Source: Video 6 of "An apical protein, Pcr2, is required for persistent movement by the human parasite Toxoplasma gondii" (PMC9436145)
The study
The authors identify Pcr2, a protein of the apical complex (the cytoskeletal apparatus at the parasite's front end), make parasites lacking it, and test what it does in invasion, replication, egress and motility.

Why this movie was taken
It is part of a 3-D motility assay that examines extracellular parasites away from host cells, in 50% Matrigel, a gel approximating the extracellular matrix. Three panels, left to right: WT (parental RHΔhxΔku80 line), pcr2KO (Pcr2 knockout, Δpcr2) and Comp (knockout complemented with mEmeraldFP-tagged Pcr2). Imaging is label-free DIC (greyscale) at 37°C; no fluorescence is shown. Each frame is a focus-stacked 2-D projection of a 3-D stack (41 sections, 1 µm apart), so movement in depth is flattened. Stacks are about 1.6 s apart; 150 frames, about 4 min in all. Playback is 10 frames/s. Scale bar 10 µm (bottom right). No clock is printed.

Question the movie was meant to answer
How do individual parasites of each line move, or not move, through the gel over time, and do the three lines differ?

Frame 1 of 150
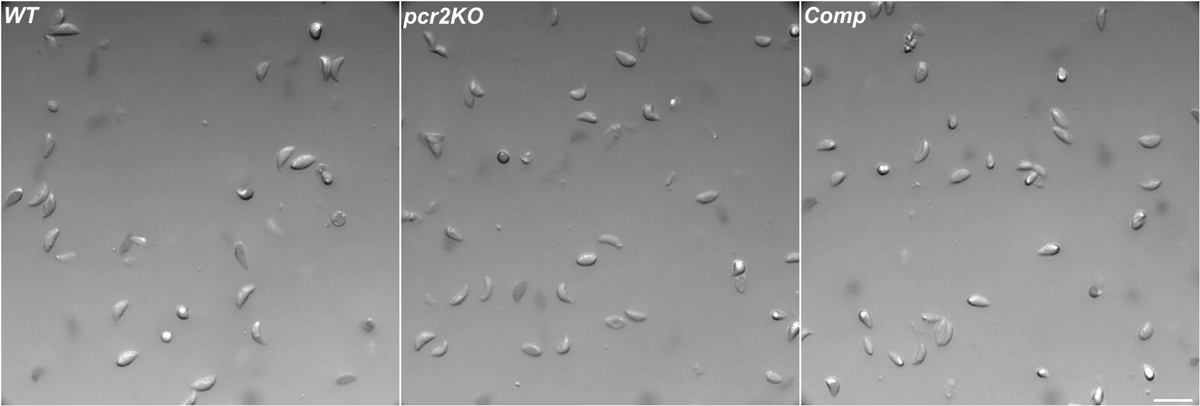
These are extracellular *Toxoplasma* tachyzoites, single cells that must glide through matrix to reach and enter a host cell. From other work, gliding begins at the apical end, where the conoid and its surrounding rings sit: micronemes release adhesins there, actin filaments start near the conoid, and myosin motors anchored in the inner membrane complex drive actin-coupled adhesins rearward, pushing the parasite forward. In 3-D gels the curved, microtubule-supported body typically advances along a corkscrew path. Because Pcr2 belongs to the apical complex, the experiment asks whether losing it stops parasites from moving, or disturbs how movement is started, sustained or steered, and whether restoring Pcr2 repairs that.

In all three lines the parasites lie dispersed in the Matrigel, singly or in small groups, at varied orientations. Most keep the crescent or teardrop shape with one narrower end, so the knockout has no obvious gross defect in cell form at this resolution. The compact round profiles present in each line may be parasites seen end-on or rounded, damaged cells; the projection cannot separate these. One time point cannot show who is gliding, so these positions are the baseline: a moving parasite should leave its place, while a stalled one should keep it.

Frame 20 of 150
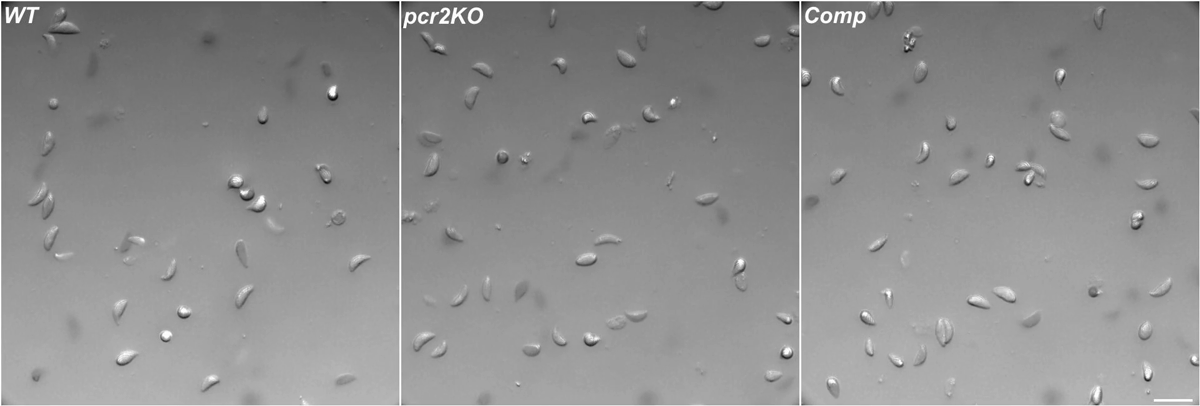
WT and complemented parasites are already making long runs, while the knockout moves in short pieces, so the actin–myosin engine works without Pcr2 but seems not to stay engaged. In about 30 s one WT cell glides roughly 33 µm (near 1.1 µm/s), its crescent flipping as it goes, as corkscrew motion in gels predicts. A neighbouring WT pair crosses, travels about 15 µm and halts beside a stationary parasite, and another rises into view and covers a similar distance. Complemented parasites keep pace: one runs about 19 µm down the side of its field, and two others cover about 16 µm.

Knockout cells start too. One shifts about 8 µm, barely advances for about 10 s, then moves again; another creeps about 9 µm with pauses of roughly 6 and 14 s; a third leaves its touching neighbour. Many cells in every line stay put.

The WT pair turn from crescents to compact profiles as they reorient, and a round WT profile that rested for about 22 s tips over and glides out of the field, so some round shapes are intact parasites seen end-on.

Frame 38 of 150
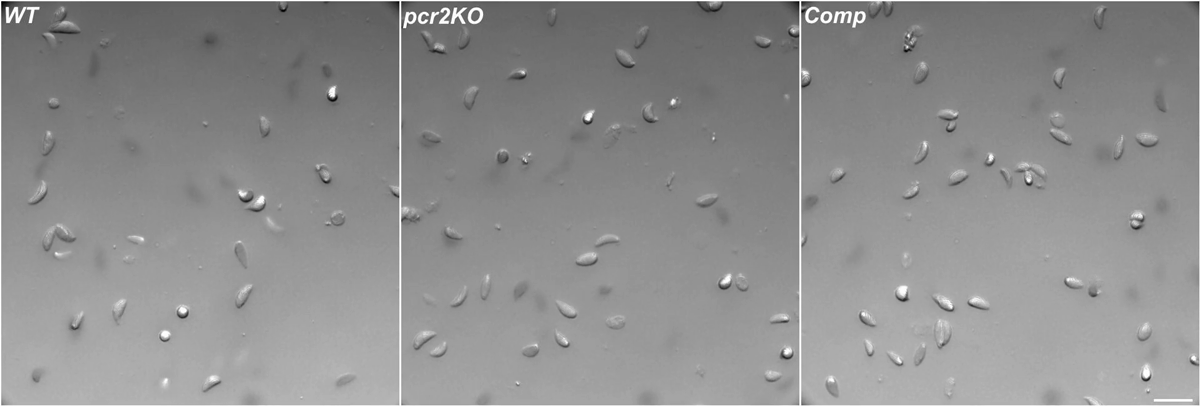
Sustained gliding is now clear in WT and complemented parasites, while the knockout's displacements are shorter. One WT cell travels roughly 30 µm in about 30 s, near 1 µm/s, passing a resting parasite and alternating crescent poses as it advances; that fits corkscrew gliding with the motor engaged throughout. A second WT cell stays beside its neighbour for about 20 s, then sets off abruptly, so immobility here can be a resting state. A third leaves a cluster and blurs, probably gliding out of the focal range.

Complemented cells do the same. One covers about 25 µm in 22 s, sliding past a resting parasite and then dipping through focus. Another glides about 16 µm to a rounded parasite, stalls against it for about 5 s, curls over it and continues, so an obstacle delays its run without ending it.

Knockout cells still start: two shift about 10 µm, roughly one and a half body lengths, but unevenly, with rests of about 14 and 6 s, and one then ceases to advance for the rest of the interval. This suggests that Pcr2 helps keep propulsion going, probably by sustaining actin or adhesin supply at the apex, though the movie cannot show which. Many cells in every line remain still.

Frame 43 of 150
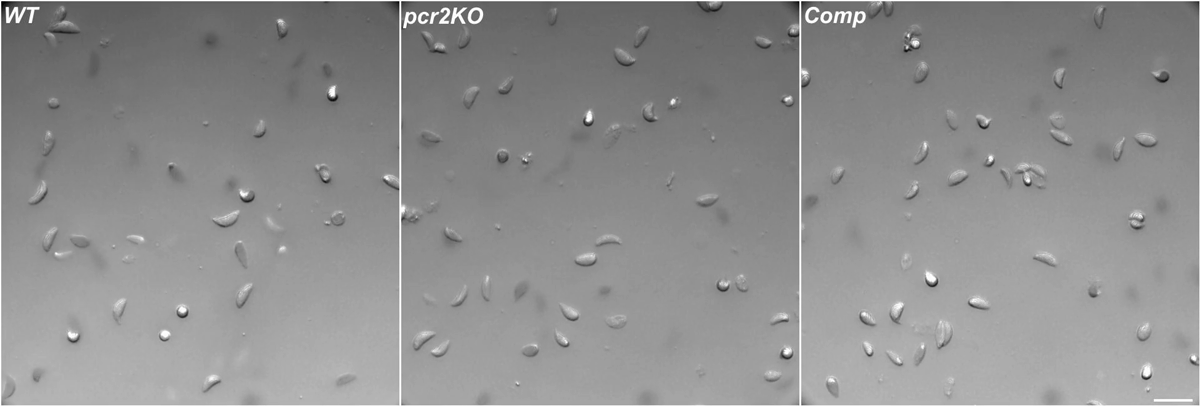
Gliding is running in several WT and complemented parasites at once, while the knockout mostly stays put. Over about 8 s, one WT cell leaves its neighbour and travels roughly 9 µm, opening from a compact end-on profile into a full crescent. Another WT cell leaves the side of its partner, and a third comes out of blur front-end first, so it is moving in depth as well. In the complemented line, one parasite covers about 10 µm and another pulls away from the cell it was touching by a similar distance. Both lines again reach about 1 µm/s, so contact between parasites need not end a run.

One knockout parasite turns nearly in place, then shifts about 4 µm at the end; another comes into view near the edge and stops. Reorientation with little net advance suggests that its motor generates force but propulsion is not sustained. Eight seconds is too short to exclude ordinary pausing.

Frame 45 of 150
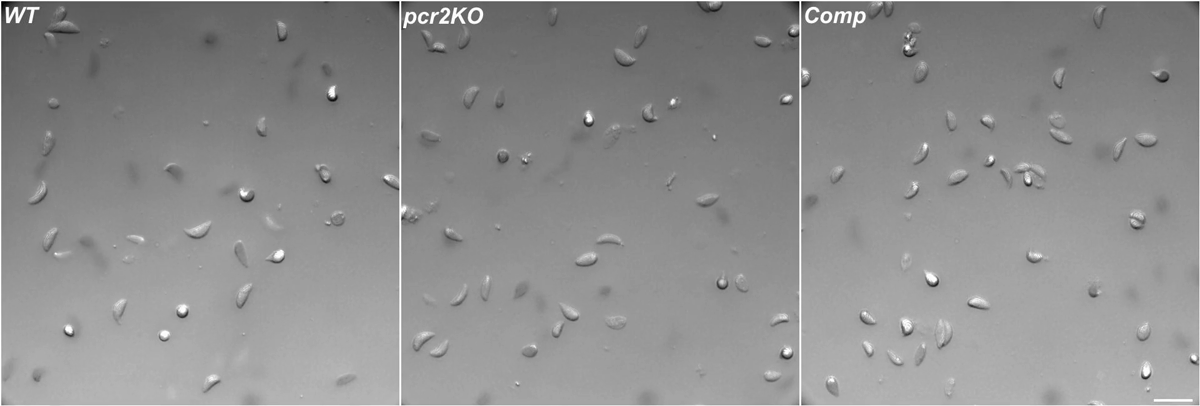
A WT parasite now completes what looks like one full corkscrew turn, the clearest sign yet that its motor stays engaged through a helical cycle. In about 3 s its crescent flips to the opposite curvature and back while it advances roughly 7 µm, about one body length. This is over 2 µm/s, so the earlier figure of about 1 µm/s understates the peak speed. Probably the rearward pull of adhesins and the body's fixed curvature turn thrust into rotation coupled to advance.

Other WT cells travel mainly in depth: one sinks out of focus, while two others come into view from blur. In the complemented line, one parasite shifts about 5 µm and another about 3 µm as it turns end-on.

Two knockout parasites also move, each about 3 µm, and one turns from a crescent to a narrow profile. Movement and reorientation therefore do not require Pcr2; 3 s cannot show whether these runs will last.

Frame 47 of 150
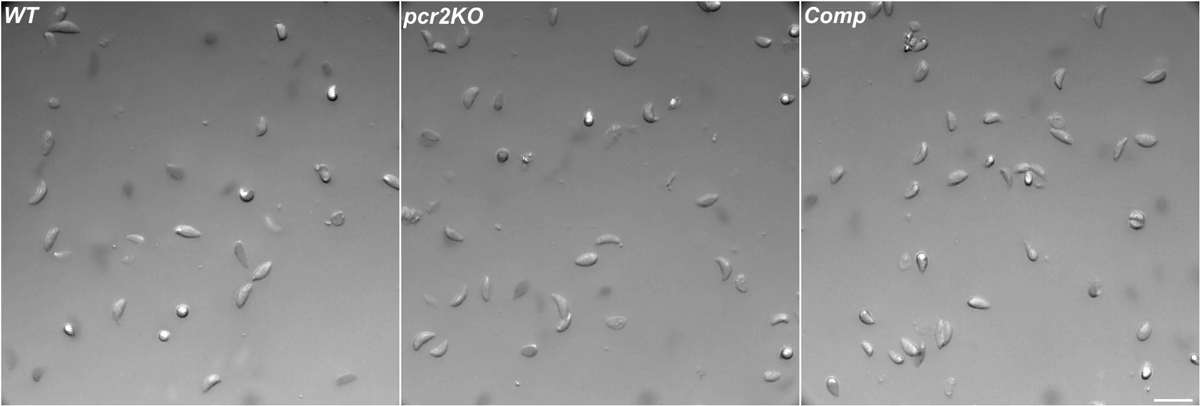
Gliding here runs as turns followed by brief slow phases, and WT and knockout parasites both show that rhythm, so a short stall alone cannot mark the loss of Pcr2. The WT corkscrewing cell rolls from crescent to spindle while advancing about 2 µm, then nearly halts in the next 1.6 s. Another WT cell opens from an end-on profile and glides about 5 µm until it touches a resting parasite.

In the knockout, one compact cell tips into a crescent and shifts about 4 µm over both steps, so round profiles in this line too can be intact, motile parasites. A second swings against its neighbour, reversing curvature, and then advances little.

Complemented parasites are the most active: two move about 5–6 µm, and several others turn from end-on to lengthwise. Such turning probably reflects the motor acting on a curved body anchored unevenly in the gel. What should separate the lines is whether stalled cells resume.

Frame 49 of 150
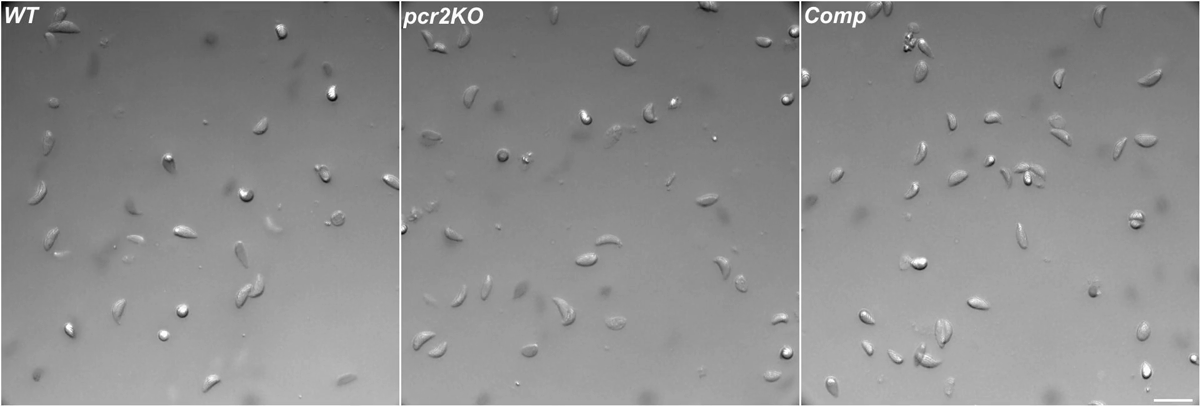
Contact with another parasite does not stop a gliding WT cell: the one that reached a resting neighbour now slides along its side for about 4 µm in 3 s. Its motor evidently stays engaged, probably because it still grips the surrounding gel, though it may also grip the neighbour's surface. A blurred WT cell advances about 5 µm, faster in the first step, while another tips from lengthwise toward end-on, lifting its path into depth.

Complemented parasites keep pace. One unfolds from a teardrop into a spindle and moves about 5 µm across both steps without pausing; another crosses its cluster and emerges as a crescent, and a third mainly swings sideways.

Knockout cells change less. A compact one tilts with about 1 µm of shift, one sinks out of focus, and a touching pair closes into overlapping profiles. An entrant at the field's edge shows that some still travel. This fits poorly sustained knockout runs, but 3 s cannot exclude pauses.

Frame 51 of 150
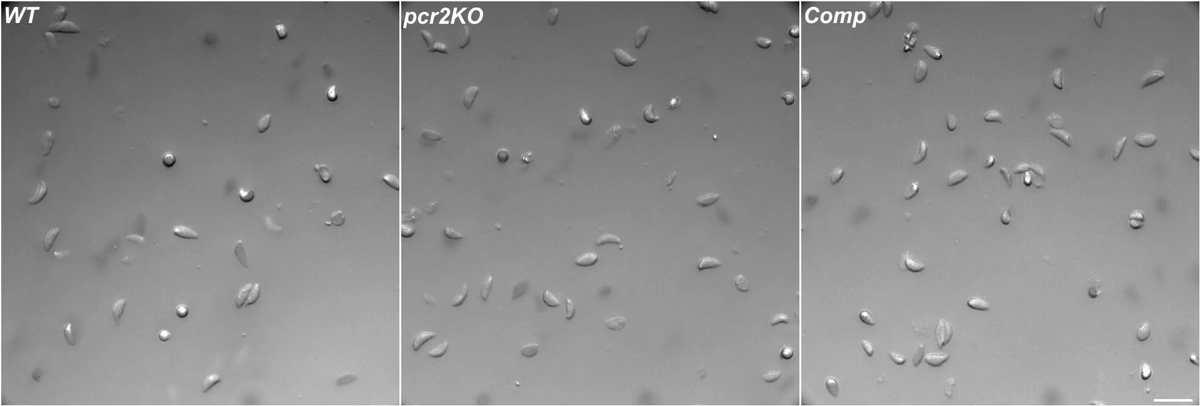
Gliding restarts in two knockout parasites, so the motor can re-engage without Pcr2 and a stall is not always final. The overlapping knockout pair mentioned before changes little in the first step, then separates in the second, its members ending roughly 5 µm apart. A second knockout cell swings from steep to nearly horizontal and advances about 3 µm, mostly in the second step. Both are late bursts, probably brief re-engagements of adhesins with the gel; most other knockout cells hold position.

WT motion is partly in depth. One teardrop turns end-on, then stays in place, while a blurred cell keeps gliding for about 6 µm and fades. The cell alongside its neighbour slides on by about 2 µm, but slows.

One complemented parasite advances about 6 µm through both steps as it turns from spindle to compact profile, again without a visible pause. Another unfolds from compact to crescent with little advance, so turning without progress is not specific to the knockout.

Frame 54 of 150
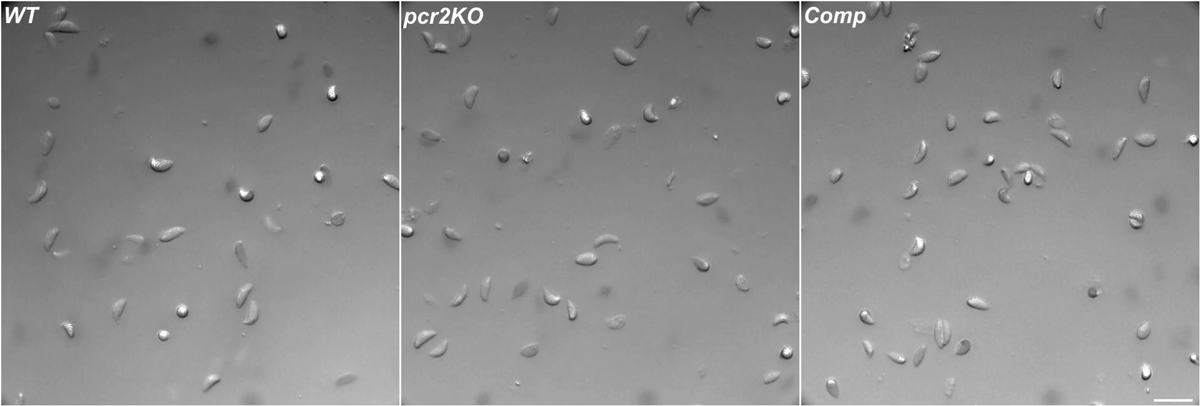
End-on and stalled parasites re-engage their motors in WT and Comp, so a pause is often a phase between pulls. Over about 5 s, a WT cell that was end-on tips into a crescent with only 2 µm of shift; some of its apparent rest may have been gliding in depth. Another WT cell holds still, rolls, then advances about 3 µm in the last step. The one sliding along its neighbour rolls and passes on by about 5 µm, slowing as it goes, so contact still has not stopped it.

Complemented parasites move similarly: one leaves its cluster, covering about 7 µm as it turns compact; another moves about 5 µm, then halts; a third rests before swinging abruptly.

Knockout motion is smaller. One cell turns toward end-on with about 2 µm of shift, and another enters at the edge, but most hold position. This fits weakly sustained thrust without Pcr2, probably not lost motor function, though hidden depth movement limits the comparison.

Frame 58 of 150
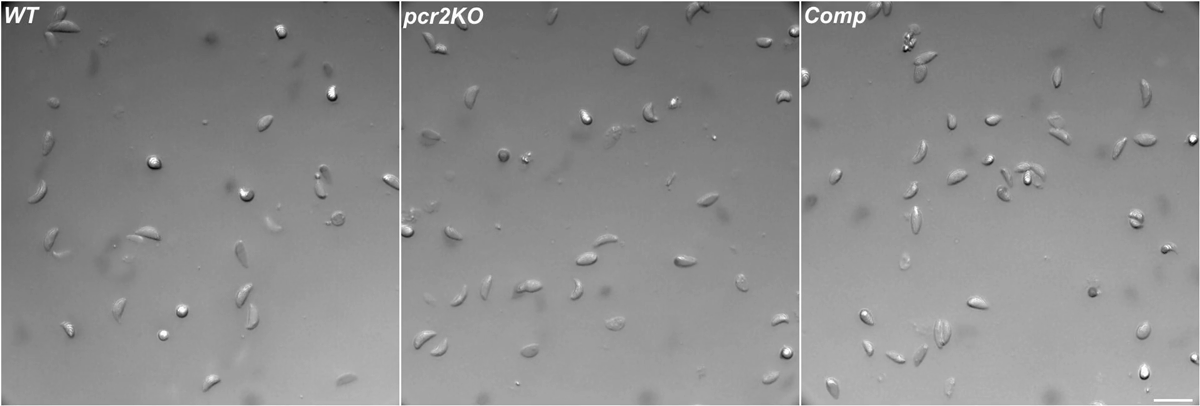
Gliding comes in bursts in all three lines, and knockout parasites now match the others' step speed, so without Pcr2 the motor can still deliver near-normal thrust. Members of a close knockout pair shift roughly 4–5 µm each, mostly within one 1.6 s step, then slow. They end about 6–7 µm from where they began, one of them beside a blurred neighbour. A third covers about 3 µm in the first step and then only creeps. This weakens the last note's impression of smaller knockout motion.

A WT cell flips its crescent's curvature while advancing about 6 µm in 3 s, fitting half a corkscrew turn, then halts overlapping a resting parasite. Contact may end some runs, though this could be an ordinary pause. Another WT cell tips end-on.

A complemented parasite rests, jumps about 4–5 µm, then keeps advancing slowly, while another vanishes, probably into depth. Any Pcr2 defect probably lies in repeating such bursts, which 6 s cannot show.

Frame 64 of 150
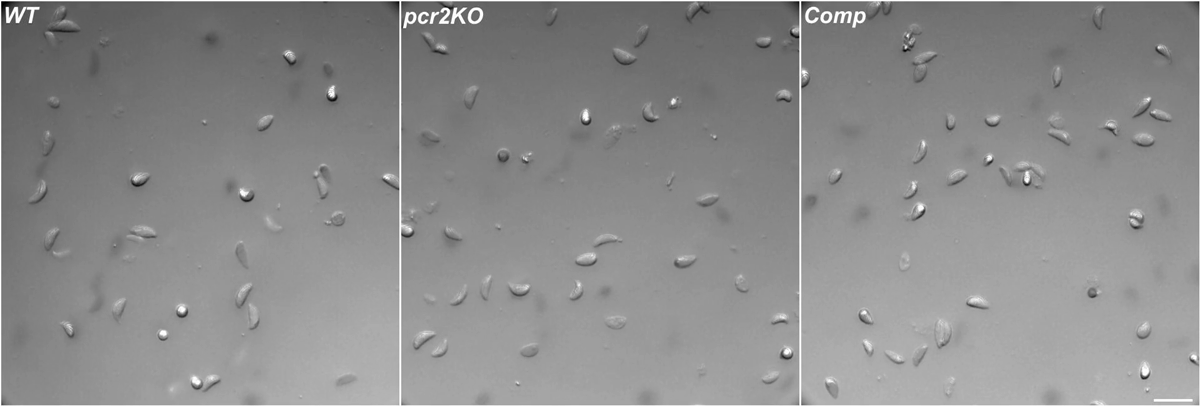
Complemented parasites keep their motors engaged through this roughly 10 s interval, whereas knockout motion largely dies away. Two complemented cells enter from the field's edges and each cover about 11 µm, slightly over 1 µm/s on average. One passes from compact to spindle to crescent as it advances, consistent with helical gliding. Another leaves the field.

WT cells also make progress. An end-on parasite opens into a crescent while gliding about 7 µm fairly steadily. Another tilts slowly for about 6 s, then advances roughly 4 µm in two steps, so reorientation can lead into a productive run.

In the knockout, the cell beside the blurred neighbour opens into a crescent and shifts 2–3 µm early, then stays put. Others only tilt or hold position. The earlier knockout bursts therefore are not visibly repeated here, supporting a defect in sustaining or re-engaging propulsion, probably through irregular actin or adhesin supply. Resting WT and complemented cells, and hidden depth movement, still limit that inference.

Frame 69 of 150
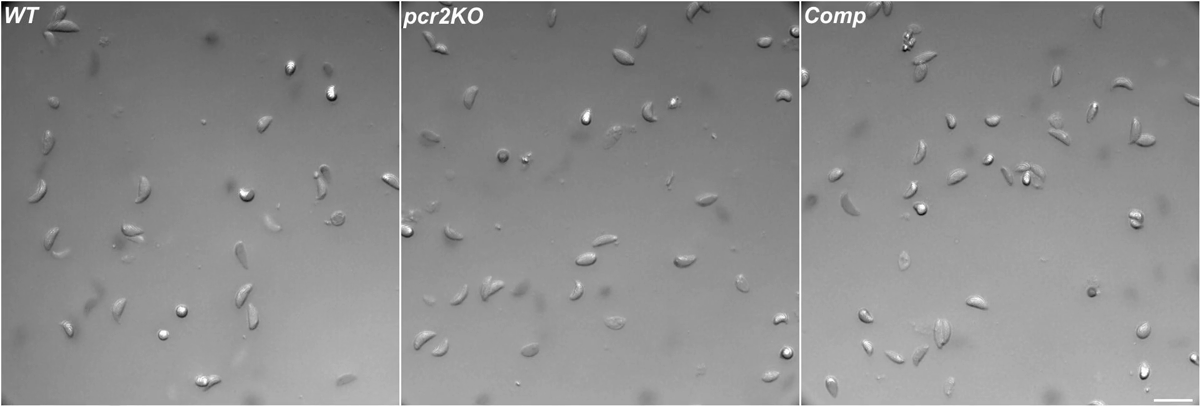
Complemented parasites sustain propulsion through these 8 s, while the clearest knockout run is one late burst. One complemented cell glides about 14 µm in consecutive steps, averaging nearly 2 µm/s before it reaches the edge of the field. Nearby, a second passes over its neighbour, going from lengthwise to nearly end-on to crescent while advancing about 12 µm; it slows only as it turns end-on, as expected if helical rotation and thrust stay coupled. Another rises from blur into a crescent, so it was moving in depth.

In the knockout, one crescent rests for about 5 s, then covers roughly 6–7 µm in two steps and reaches its neighbour. Bursts can therefore restart without Pcr2, which softens the last note's suggestion that they had died away. Most other knockout cells hold position.

A WT cell stays end-on for several seconds, then swings into a crescent with only 2–3 µm of shift, so WT motion is intermittent too. The contrast remains run continuity, probably reflecting steadier apical actin or adhesin supply with Pcr2.

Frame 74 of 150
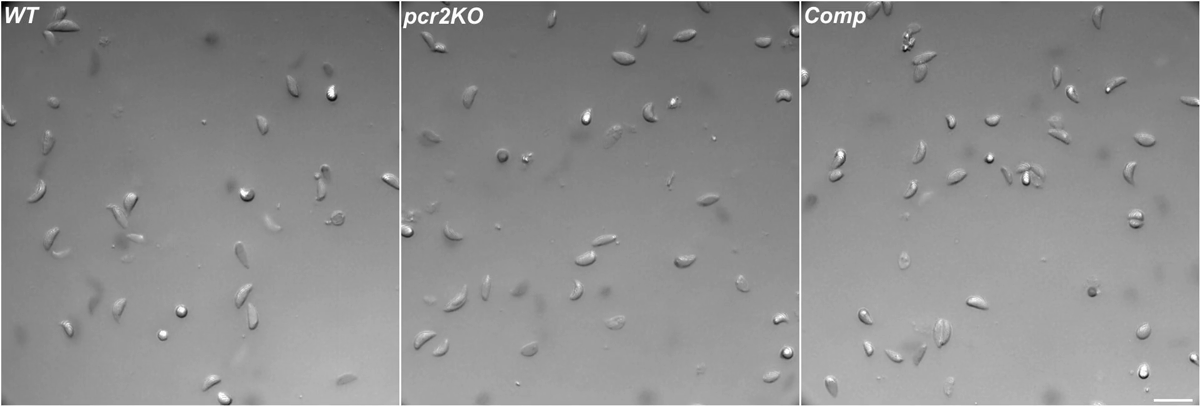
Complemented parasites again keep thrust and rotation coupled. One travels about 12 µm in 8 s (near 1.5 µm/s), changing from crescent to spindle to compact and back to crescent as it passes a resting cell. Another covers about 11 µm, slipping past its neighbour, so contact still does not end these runs.

WT propulsion is more intermittent. One parasite turns from crescent to compact while moving 4–5 µm, then nearly stalls. Close by, a cell rests beside its partner for about 5 s, then swings away and covers roughly 5 µm in two steps.

The knockout is more active than in the last interval. A parasite in a touching group waits, then advances roughly 7–9 µm to overlap the next cell. Another enters fully from the edge and moves about 6 µm, fastest at the end. Delayed starts also occur in WT, so they are not a Pcr2 signature. The remaining contrast is long, continuous runs, clearest here in Comp; most knockout cells hold position.

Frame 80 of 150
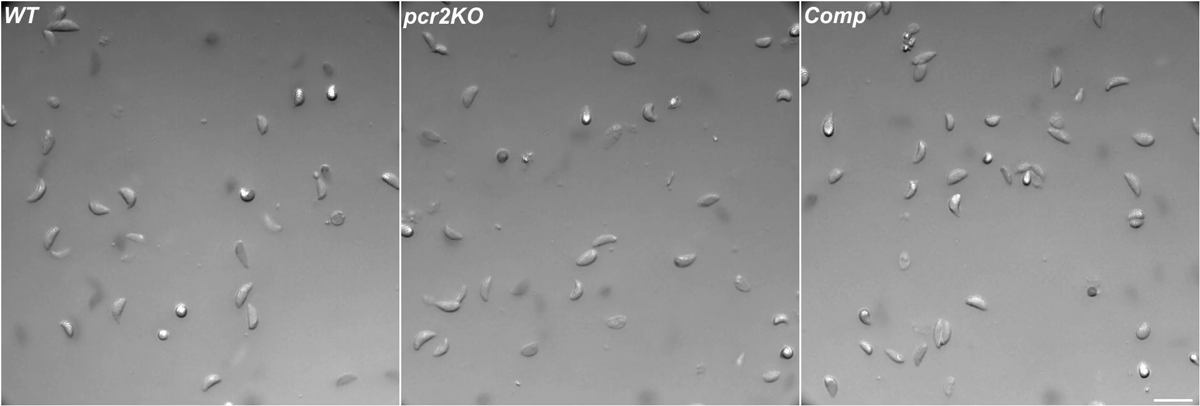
Complemented parasites again give the steadiest propulsion, whereas WT cells pause between pulls and the knockout is mostly at rest. Over about 10 s, one complemented cell leaves its resting neighbour and glides about 9 µm, near 1 µm/s, passing from compact to crescent to nearly end-on, as helical gliding predicts. Another rises into view beneath a resting cell and advances about 2–3 µm, so it had been travelling in depth.

In WT, one of a touching pair swings outward early, slowly tilts to lengthwise, then moves about 3 µm in the last step. Its partner rolls from teardrop to crescent with about 1 µm of shift, so a nearly stationary WT cell can still generate torque, probably from adhesins gripping the gel unevenly.

The knockout cell that had overlapped its neighbour shifts only 2–3 µm, mostly early, without continuing its run, and one slender profile appears late. This fits poorly sustained propulsion, but WT intermittency keeps the contrast modest here.

